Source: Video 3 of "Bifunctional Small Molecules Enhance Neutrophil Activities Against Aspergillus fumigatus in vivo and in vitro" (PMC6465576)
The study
The authors test small molecules that join an antifungal part, which binds the fungus, to a formyl peptide (fMLP), a ligand of the neutrophil receptor FPR1. They film human neutrophils with the mould Aspergillus fumigatus in microfluidic devices.

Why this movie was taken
It is the chemotaxis-chamber assay with C-016 (amphotericin B linked to fMLP). Conidia (spores) and compound are loaded in the chamber, and the device is washed outside. Primary human neutrophils are put in a separate loading reservoir and can reach the chamber only through a 600 µm long channel. Blue: Hoechst, neutrophil nuclei. Red: RFP made by the fungus. Grey: transmitted light. One chamber is shown. The printed clock runs from 0:04:01 to 20:03:51 (h:min:s), about 15 min per frame. No scale bar; dose not given for this movie (100 nM in the text for this assay, 10 nM in the methods).

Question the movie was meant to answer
With C-016 in the chamber, do neutrophils enter, how many and when, and what happens to the conidia?

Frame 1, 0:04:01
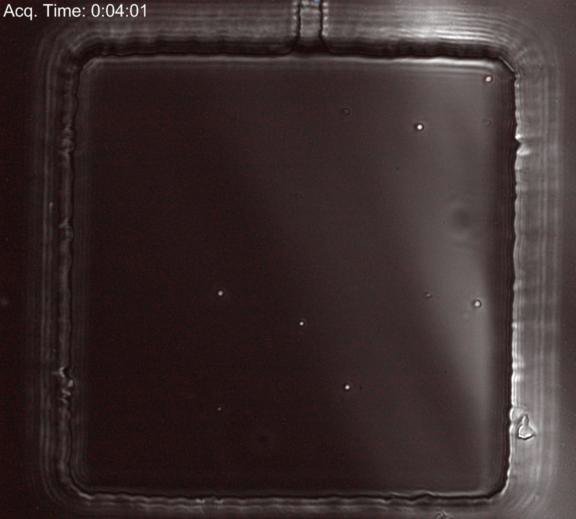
The system is a small encounter between a mould and human immunity. Resting Aspergillus fumigatus conidia sit in a chamber that primary neutrophils can reach only by crawling along a 600 µm channel, which opens through one wall. Neutrophils carry FPR1, a G-protein-coupled receptor that senses formyl peptides; in other work, a gradient of such ligand polarises actin toward the source and drives the cell up it. C-016 should lodge in fungal membranes through its amphotericin B part, which binds ergosterol, and display fMLP, so that each conidium becomes a possible beacon. The test is whether that signal draws neutrophils in before the spores swell and germinate, and whether the arrivals contain them.

At four minutes, the chamber holds only fungus. About six small, round, refractile bodies, most likely single conidia, lie scattered and well apart, with no germ tubes; a few fainter specks could be out-of-focus spores or debris. One spore, in a corner at the end of the entrance wall, carries a trace of RFP above background; the others show none, which fits dormant spores making little protein. No Hoechst-stained nucleus lies inside the chamber. A faint Hoechst-like trace in the channel, at the edge of view, may be a first neutrophil approaching, but one frame cannot establish that. Recruitment into the chamber therefore starts from zero.

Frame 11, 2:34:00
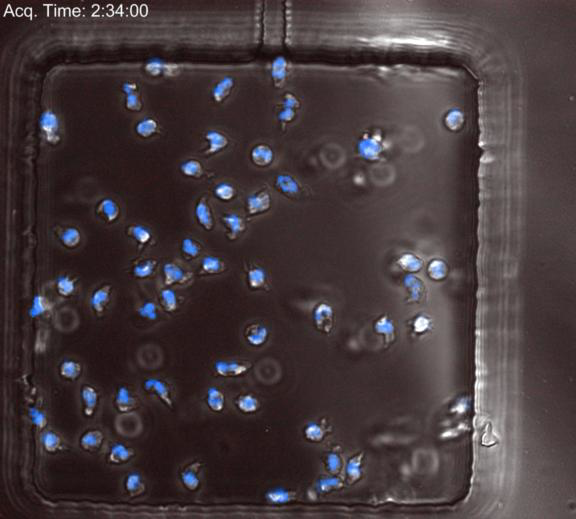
Neutrophils are entering fast and in large numbers. Three are inside and two at the entrance by 0:19, about ten are inside by 0:34, then roughly 30 by 1:19 and 50 or more by 2:34, with the gain slowing late and the visible channel nearly empty. This fits FPR1 sensing of fMLP from C-016, although cues from the spores or relayed by neutrophils (such as LTB4) could contribute. Early entrants are stretched, with lobed nuclei and trailing tails; many later cells are rounder, perhaps because uniform ligand or desensitised FPR1 weakens directional cues. They patrol the whole chamber with no large swarm.

The spores are met at once. One is gone by 0:19 with a neutrophil beside its site, and two more by 0:34; at 0:49 the neutrophil at the third site holds a bright, spore-sized body beside its nucleus, so phagocytosis is likely. Another spore near the far wall stays untouched to at least 1:19. The faintly RFP-positive spore is handled differently: it leaves its corner by 0:34, lies free at 0:49, and is free again some seven cell diameters away at 1:04. It is free at 1:34 and 1:49, touches a neutrophil at 2:04 and sits on one at 2:34. A spore cannot crawl, so neutrophils probably pick it up or push it and let go, although flow could move it. No germ tubes appear.

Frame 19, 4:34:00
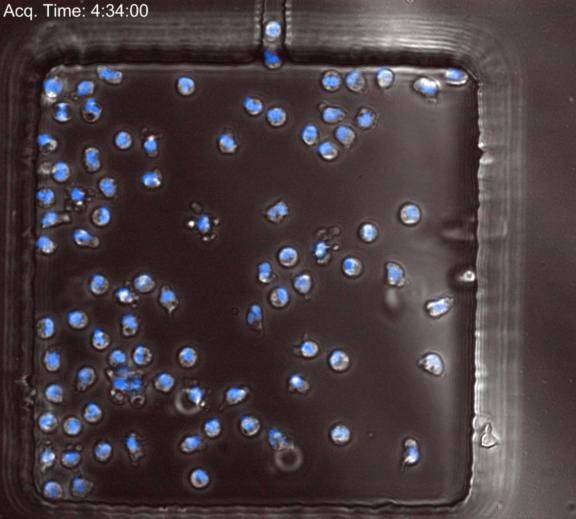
Recruitment continues but is slowing toward a plateau: in-focus neutrophils rise from about 50 to roughly 75-80 by 3:34 and about 84 by 4:34. One or two nuclei still occupy the channel or its mouth at most times, so the nearly empty channel at 2:34 was a lull rather than the end of traffic. Some cells could also be leaving.

The neutrophils shift from stretched crawlers to mostly round cells with short or no tails. This suggests lost polarity, probably because ligand has evened out or FPR1 has desensitised; ageing or stress could also contribute. They still relocate between frames: loose groups near the entrance at 2:49 and in a far corner at 3:34 disperse, unlike a sustained swarm. From about 3:04 a few cells are ringed by small vesicles or blebs, consistent with early apoptosis, although vigorous ruffling or compound toxicity could look similar.

The RFP-positive spore is free again at 2:49, about five cell diameters from where it sat on a neutrophil 15 minutes before, and still free at 3:04. By 3:19 a bright body of the same size lies against or inside a neutrophil nearby, so that cell has probably caught it. At 4:19 a vesicle-fringed neutrophil just inside the entrance carries a similar RFP-tinted body, perhaps the same spore, though frames between do not let it be followed. No germ tube appears; conidial killing is unproven.

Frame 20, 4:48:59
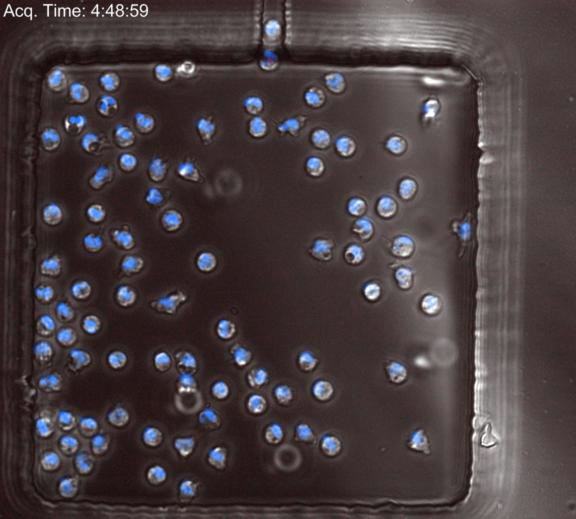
Neutrophil numbers have levelled off at roughly 80-90 in-focus cells, the change from the previous frame being within counting error, so any remaining entry is slow or balanced by exit. Two nuclei still occupy the channel and its mouth.

The cells remain motile even though most look round. A tight knot near the lower left, which contained several vesicle-ringed cells at 4:34, has dispersed, and a loose group of about ten now sits in the formerly sparser right half. A few cells are stretched or spread. Most probably move in short bursts between rounded pauses, with no persistent focus holding them.

The conspicuous vesicle rings have gone, leaving no obvious fragmented corpses. This weakens my earlier suggestion of early apoptosis: transient blebbing or ruffling fits better, although cells cannot be matched individually across 15 minutes.

No germ tube is visible. A faint RFP-like tint on the neutrophil at the channel mouth is too weak to interpret, so the fate of the conidia remains unresolved.

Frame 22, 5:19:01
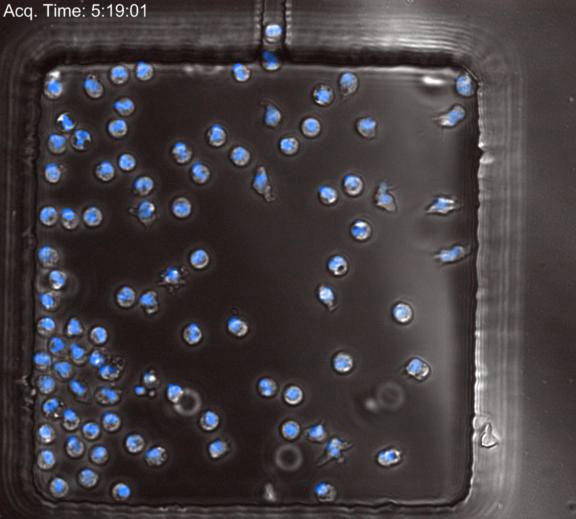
The neutrophil population is holding steady at roughly 85-90 in-focus cells and still reshuffling, so the chamber remains occupied by motile cells with little net entry. The loose group of about ten in the right half has dispersed, while a band of 20 or more cells has packed along the lower left wall. That could be local attraction, for example by LTB4, but crowding against a wall looks the same, and no fungal focus is visible there. Stretched cells near the opposite wall show that some can still polarise. The two cells in the channel and at its mouth barely shift, so they may be stalled there.

A few individual cells look damaged: one, near the packed group, has separated into a small Hoechst-positive body, a bright rounded remnant and a fragment, and others have spiky or vesicle-fringed edges. This partly restores my earlier apoptosis suggestion, for a small minority, though NETosis or lysis is possible.

No germ tube appears, so fungal growth still looks restrained, without proof of killing.

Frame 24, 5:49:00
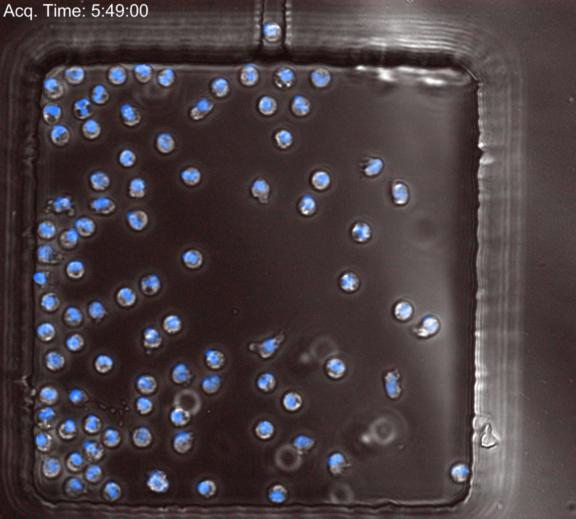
The neutrophil population stays at its plateau, about 85-90 in-focus cells, while individual cells continue to switch between crawling and resting. Around a dozen are stretched or irregular at 5:34, mostly in the upper half, but by 5:49 nearly all are round again. This supports short motile bursts, so the actin machinery can still polarise without a lasting directional cue. The packed band along the lower left wall has loosened and spread up that wall, which argues against a persistent attractant focus there.

The neutrophil at the channel mouth is gone by 5:34, probably having entered, so my suggestion that both were stalled holds only for the one still fixed in the channel.

A vesicle-fringed cell in the lower right corner at 5:34 is replaced by a smooth, round one, consistent with reversible blebbing. A trail of granules near the lower left wall may be debris from the earlier fragmented cell.

No germ tube appears; the faint reddish tint is uniform, even outside the chamber, so it is not localised fungal RFP.

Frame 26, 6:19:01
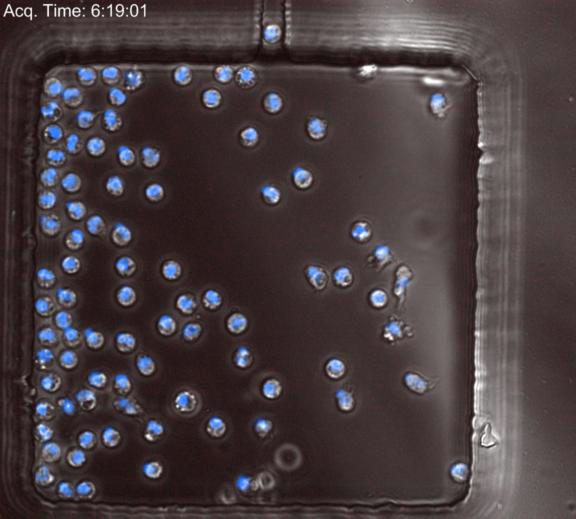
The neutrophil plateau holds, at roughly 85-90 in-focus cells, but the cells now crowd along almost the full height of the left wall and thin out in the middle. The movement behind this is mostly individual: about two thirds of the cells shift by more than 0.4 of a cell diameter per 15 minutes, in all directions, and about one in ten, including the channel cell, stays put. The average bias toward that wall is only about 0.15 of a cell diameter per 15 minutes. A small bias on scattered motion fits crawling with a weak attractant, preferential sticking at the crowded wall, or a gentle flow; a shared passive drift cannot explain most of it.

Active behaviour is clearest in a loose right-side group of about seven, where some cells are stretched or tailed. One spiky cell there becomes vesicle-fringed by 6:19. Another mid-chamber neutrophil is surrounded by vesicles at 6:04, yet only small fragments remain nearby at 6:19; reversible blebbing, displacement or breakup could explain that.

No germ tube is visible, and the only localised RFP is a weak tint on a neutrophil beside the entrance, near the limit of detection.

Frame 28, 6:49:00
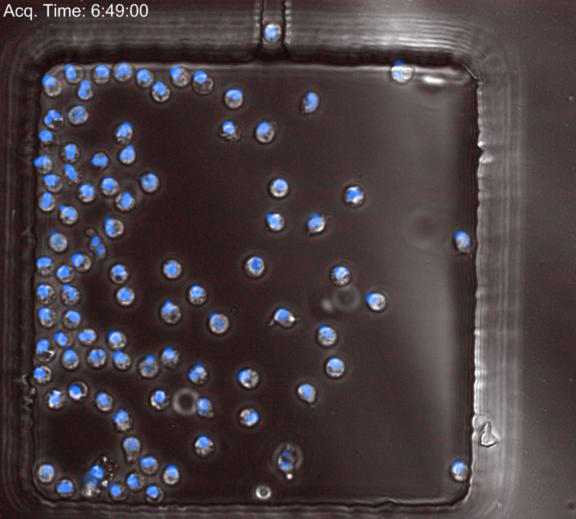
The neutrophil population stays at roughly 85-90 in-focus cells, with local movement but little net recruitment. The stretched right-side group has mostly rounded and scattered by 6:34. Cells remain crowded along the left wall, but some round cells elsewhere hold still while neighbours move in different directions. This again argues against uniform passive drift and favours individual motility on a partly adherent population.

Near the lower left corner, a neutrophil with a small, compact nucleus lies beside a dark, poorly Hoechst-stained body at 6:34. By 6:49 that area holds a granular clump with smeared Hoechst signal, consistent with one or more cells breaking up; lysis, NETosis or late apoptosis are all possible. Several neutrophils sit nearby, but others have left a clear patch above, so no swarm is established.

Some apparent cell rings are separate out-of-focus bodies, since one remains mid-chamber after its neutrophil moves aside. A small nucleus-free sphere at the bottom wall is unidentified. By 6:49 a neutrophil on the entrance wall, left of the channel, shows a faint but localised RFP signal inside its outline, beside the nucleus: probably a captured conidium. No germ tube appears.

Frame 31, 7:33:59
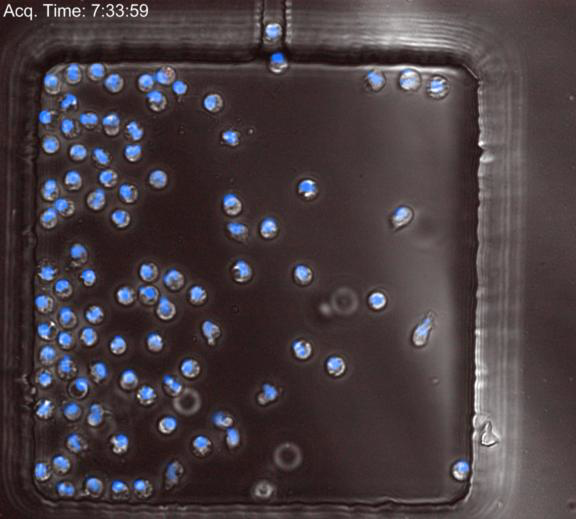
The neutrophils keep redistributing at a plateau of roughly 85-90 in-focus cells. Three round cells mid-chamber hold their places from 7:19 to 7:33 while three others join them; this selective gathering fits active motility on a partly adherent population, though no fungal focus is visible there. Tailed cells appear in the sparse right side, and three now line the far top wall, so some still polarise and explore. A neutrophil sits at the channel mouth from 7:19, either arriving or leaving.

The granular, Hoechst-smeared clump in the lower left is gone by 7:04, leaving faint out-of-focus remnants as neutrophils refill the clear patch. Clearance by neighbours or dispersal could explain this, and the breakup has not spread.

The neutrophil with the localised RFP signal moves left along the entrance wall and keeps the signal in every frame, now stronger than on any other cell. Travelling with one cell and staying beside its nucleus, the signal fits an ingested or firmly attached conidium better than autofluorescence, which other neutrophils would share. No germ tube is visible.

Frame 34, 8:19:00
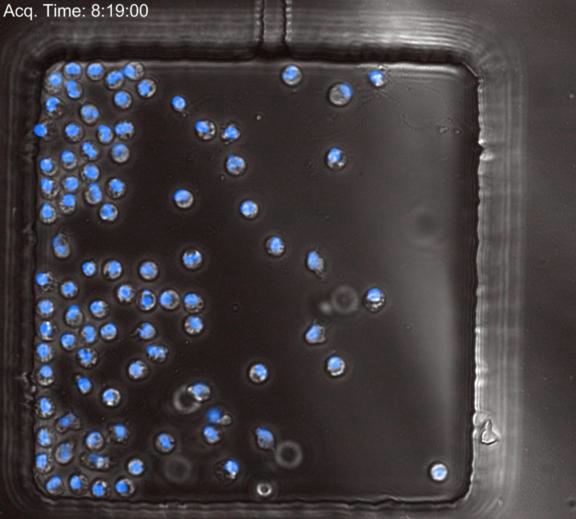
The neutrophil population remains near its plateau, about 85-90 in-focus cells, with slow entry continuing. The cell at the channel mouth was arriving: it is inside by 7:49 and moves along the top wall. The long-stalled channel cell is gone by 8:19, so it was not permanently stuck, though whether it entered or retreated is unseen.

Most cells still crowd the left side, while others elongate briefly and round up. A vesicle-fringed mid-chamber cell at 7:49 has no obvious corpse there by 8:04, again allowing reversible blebbing. In contrast, a blurred nucleus beside a small vesicular remnant near the bottom barely moves, suggesting a damaged or dying cell. A neutrophil near the top right looks swollen by 8:19, possibly early lysis.

A fine thread trails from a top-wall neutrophil at 8:04, but mostly small fragments remain by 8:19. A membrane tether or DNA strand fits better than a growing hypha. The faint RFP-like spot travels left with its neutrophil to 8:04, supporting ingested or attached material; germ tubes remain undetected.

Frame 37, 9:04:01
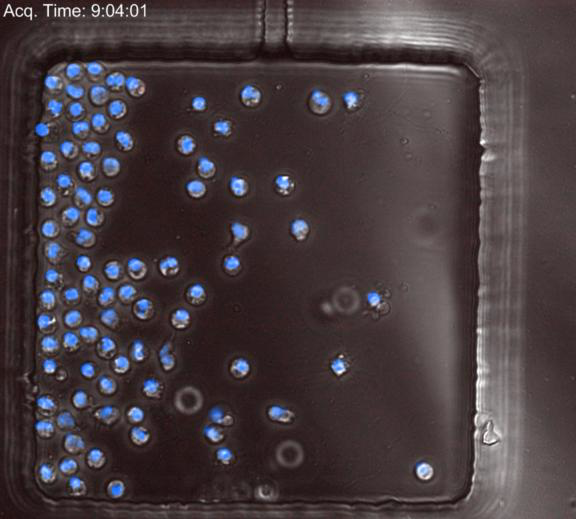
The neutrophil population holds at roughly 80-90 in-focus cells, with none visible in the channel, so recruitment has no clear net gain. Motility continues at low level: the three cells along the top wall edge leftward, a few mid-chamber cells stretch or trail tails before rounding, and the gap in the left-wall band fills. The right third is almost empty, yet no visible fungal focus explains this bias.

Damage accumulates in a small minority. A mid-right neutrophil stays put as it puts out a thread at 8:34, then becomes a compact nucleus beside a bubbled body by 9:04, probably apoptosis. A neighbour turns spiky from 8:49. Near the left wall, a small nucleus-free body persists beside another compact nucleus, and the blurred-nucleus cell near the bottom stays fixed.

The swollen top-right neutrophil moves with its nucleus intact, so my suggestion of early lysis now looks weak. A faint RFP-like signal persists on a neutrophil edging the upper-left cluster, probably cell-associated fungal material. No germ tube is visible.

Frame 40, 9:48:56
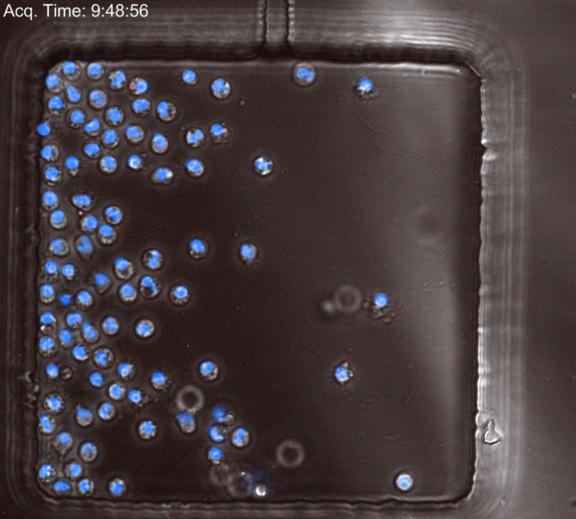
The neutrophils hold at roughly 80-90 in-focus cells, with the channel still empty, and condense further toward the left wall. Mid-chamber cells join the upper-left group, while the lower groups partly separate from it. A few tailed cells still crawl, and a top-wall neutrophil edges right as its neighbours go left, so drift alone cannot explain the movement.

That rightward cell trails a very thin, curved thread several cell diameters long, whose path changes between 9:34 and 9:48. It lacks Hoechst signal, so a membrane tether seems likelier than DNA, though sparse DNA could be missed; its thinness and shifting path argue against a hypha.

Damage stays limited. The mid-right cell remains fixed amid debris, consistent with death. A lower-middle neutrophil is vesicle-fringed at 9:19 and gone from that spot by 9:34, when a round cell appears nearby: recovery or breakup. Diffuse Hoechst signal at the bottom wall by 9:48 could be an out-of-focus nucleus or released DNA.

The RFP-like spot stays compact on its upper-left neutrophil, with no germ tube visible.

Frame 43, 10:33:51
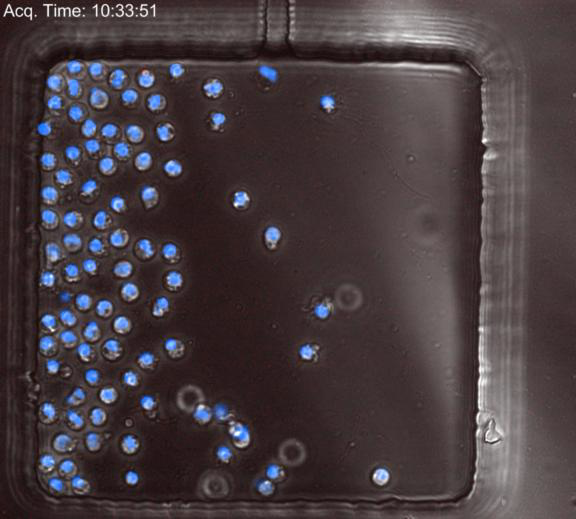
The neutrophils keep packing toward the left wall, closing the gap between the upper and lower groups. The population stays near 80-90 in-focus cells, the channel is empty, and there is no sign of net entry. Sparse right-side cells also move left, including rounded and damaged-looking ones, so slow drift or a weak attractant could contribute. Yet an elongated mid-chamber neutrophil reverses between 10:18 and 10:33, going up and right with its tail behind: some cells still polarise and crawl independently.

Correction: the mid-right cell I took as dead and fixed moves several cell diameters left with its bubbled material, so it is either alive or being carried. The diffuse Hoechst signal at the bottom wall gives way to sharp nuclei by 10:03, favouring an out-of-focus cell over released DNA.

The threaded neutrophil turns left, leaving fine strands behind it at 10:18; membrane tethers remain likeliest. The RFP-like spot stays compact on its upper-left neutrophil, with no germ tube visible, so fungal growth still appears restrained.

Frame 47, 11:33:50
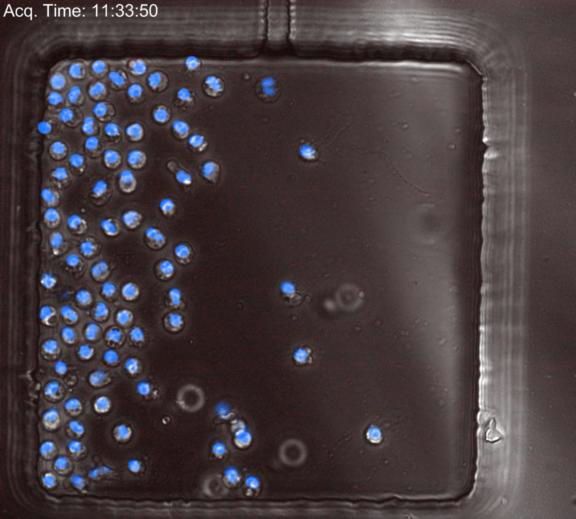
The neutrophils hold at roughly 80-90 in-focus cells, with the channel empty, as nearly all the stragglers edge left to join the wall-side crowd. Two mid-chamber cells reach its edge by 11:18-11:33 and a bottom-wall pair creeps the same way, while a lower-middle trio barely moves. Unequal speeds fit motile cells among firmly adherent ones; a weak cue or slow flow could bias direction. At the edge, stretched and tailed cells at 11:33 show that some can still polarise.

The threaded neutrophil moves left and downward with fine strands fanned out behind it, as expected for membrane tethers or retraction fibres. The bubbled mid-right cell sheds a small body by 10:48 and moves on, so it is probably leaving material behind while still moving. A smeared Hoechst-positive cell in the lower left by 11:18 may be stretched or breaking up.

The RFP-like spot stays small on its upper-left neutrophil, and no germ tube is visible.

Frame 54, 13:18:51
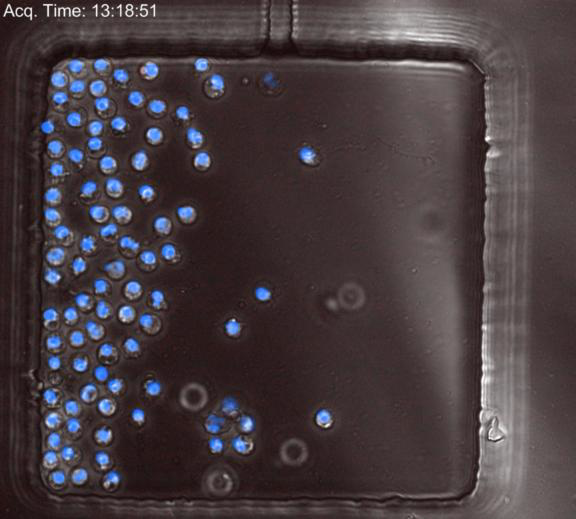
The neutrophils remain gathered along the left wall, about 85-90 in focus, with the channel empty and no sign of net entry. Three right-side stragglers edge left and a bottom-wall pair probably joins the crowd, but the threaded neutrophil wavers in place, still trailing a thin strand. Unequal movement again argues against uniform drift; membrane tethers or adhesion may hold some cells.

The lower-middle trio becomes a compact group of five by 13:18, too small and local to show swarming. At the crowd's edge, a wedge-shaped cell at 12:33 is followed by a vesicle-fringed one at 12:48 and a smooth round one by 13:03, supporting reversible blebbing if they are the same cell.

The neutrophil below the entrance stays fixed while its Hoechst signal fades, suggesting nuclear breakdown, though defocus is possible. The smeared lower-left cell leaves no obvious remnant, so stretching now seems likelier than breakup.

The RFP-like spot stays compact on its upper-left neutrophil, without a visible germ tube: consistent with fungal restraint, not proof of killing.

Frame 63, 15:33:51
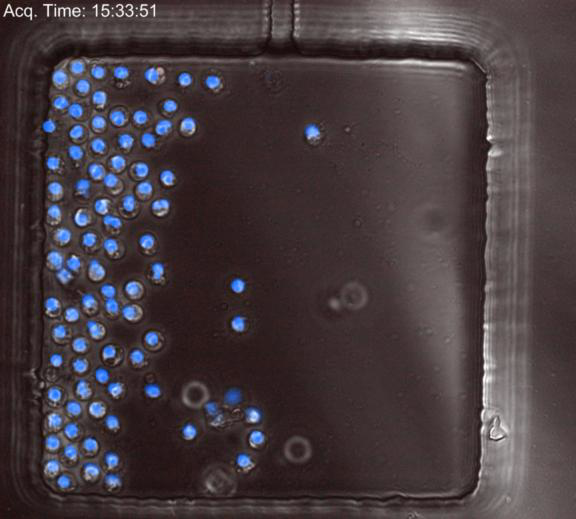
The neutrophils hold at roughly 85-90 in-focus cells with the channel empty, and the left-wall crowd tightens as its outer cells edge inward over hours. This is not uniform drift: of two mid-chamber cells, the upper moves steadily left while the lower wavers in place. The formerly threaded cell bobs up and down by about a cell diameter, and its thread has faded to small fragments.

The lower-middle group now shows damage. One member becomes a granular, Hoechst-poor remnant, consistent with lysis or late apoptosis. The right-side straggler joins nearby while others spread apart, so neither swarming nor efficient corpse clearance is evident. The fixed cell below the entrance loses almost all Hoechst signal, strengthening nuclear breakdown over simple defocus. A left-crowd nucleus blurs from 14:48, perhaps decondensing or out of focus. Most cells remain intact, so death is still a minority outcome.

The RFP-positive body stays compact beside its neutrophil's nucleus. No germ tube is visible more than 15 hours in, strengthening the case for fungal restraint, though C-016's amphotericin B part could contribute directly.

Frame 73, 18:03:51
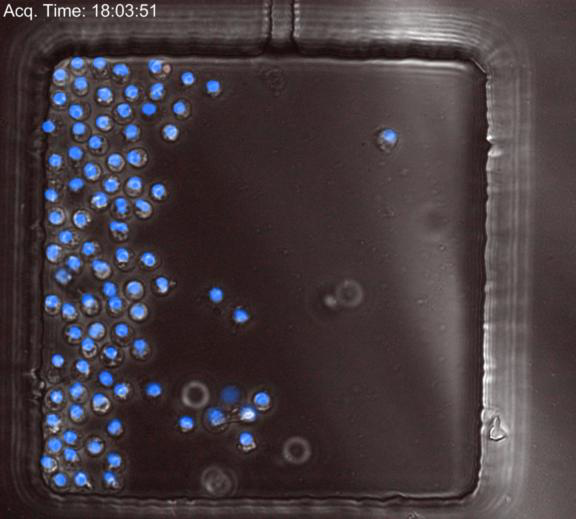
The neutrophils have settled into a late, mostly rounded and nearly still state, with numbers unchanged at roughly 85-90 in-focus cells, an empty channel and no sign of further recruitment. The left-wall crowd still jostles, but by 18:03 only about one cell in ten shifts by more than 0.4 of a cell diameter in 15 minutes, against about a quarter at 15:33. The formerly threaded neutrophil runs about four cell diameters away from that wall between 15:33 and 16:18, then nearly stops and looks round and granular by 18:03. That run opposes any uniform leftward flow and could be residual crawling, though release from a tether remains possible.

Ageing probably explains more of the picture now. Several nuclei are small, round and evenly Hoechst-bright, without visible lobes, consistent with pyknosis in apoptosis. In the lower-middle group, the long-blurred, immobile nucleus keeps fading, from chromatin loss or defocus, while neighbours shift and a thin strand links two cells. The cell below the entrance is now a Hoechst-negative ghost.

The RFP signal is now a distinct round body beside its neutrophil's nucleus, consistent with a conidium held there. It looks about one and a half times as wide as the free RFP-positive spore did in the first three hours, consistent with swelling, the first step of germination, although focus and the surrounding cell could alter its apparent size. No germ tube is visible at 18 hours.

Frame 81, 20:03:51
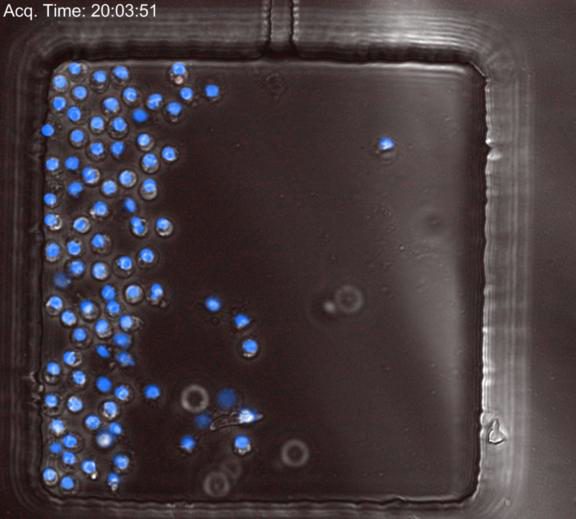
The neutrophils end the movie as a mostly rounded, ageing population, still at roughly 85-90 in-focus cells, with an empty channel and no sign of renewed entry. Ageing shows as lost movement rather than lost cells: only about one in ten shifts appreciably per frame. One leaves the lower-middle group after 18:18, travels a few cell diameters to the mid-chamber pair by about 19:03, then nearly stops.

Damage grows slowly. In the lower-middle group, between 19:03 and 19:18, one nucleus blurs, dims and moves aside while a tapered, empty-looking outline appears where its round cell was, and its neighbour's nucleus becomes spindle-shaped with a pointed end. The outline carries no RFP above background, so a spread or collapsed neutrophil fits better than a germ tube, though a hypha cannot be excluded. Blurred or misshapen nuclei in the left crowd suggest more dying cells, with defocus possible.

The RFP-positive body stays round and swings from beside to below its nucleus as that neutrophil moves, strengthening ingestion or firm attachment. It remains about one and a half times as wide as the free spore, without a germ tube. Neutrophils thus entered mainly within 3.5 hours, and no clear germ tube appeared by 20 hours. Restraint beyond possible swelling is supported, but killing, and the separate contributions of neutrophils and amphotericin B, remain unresolved.

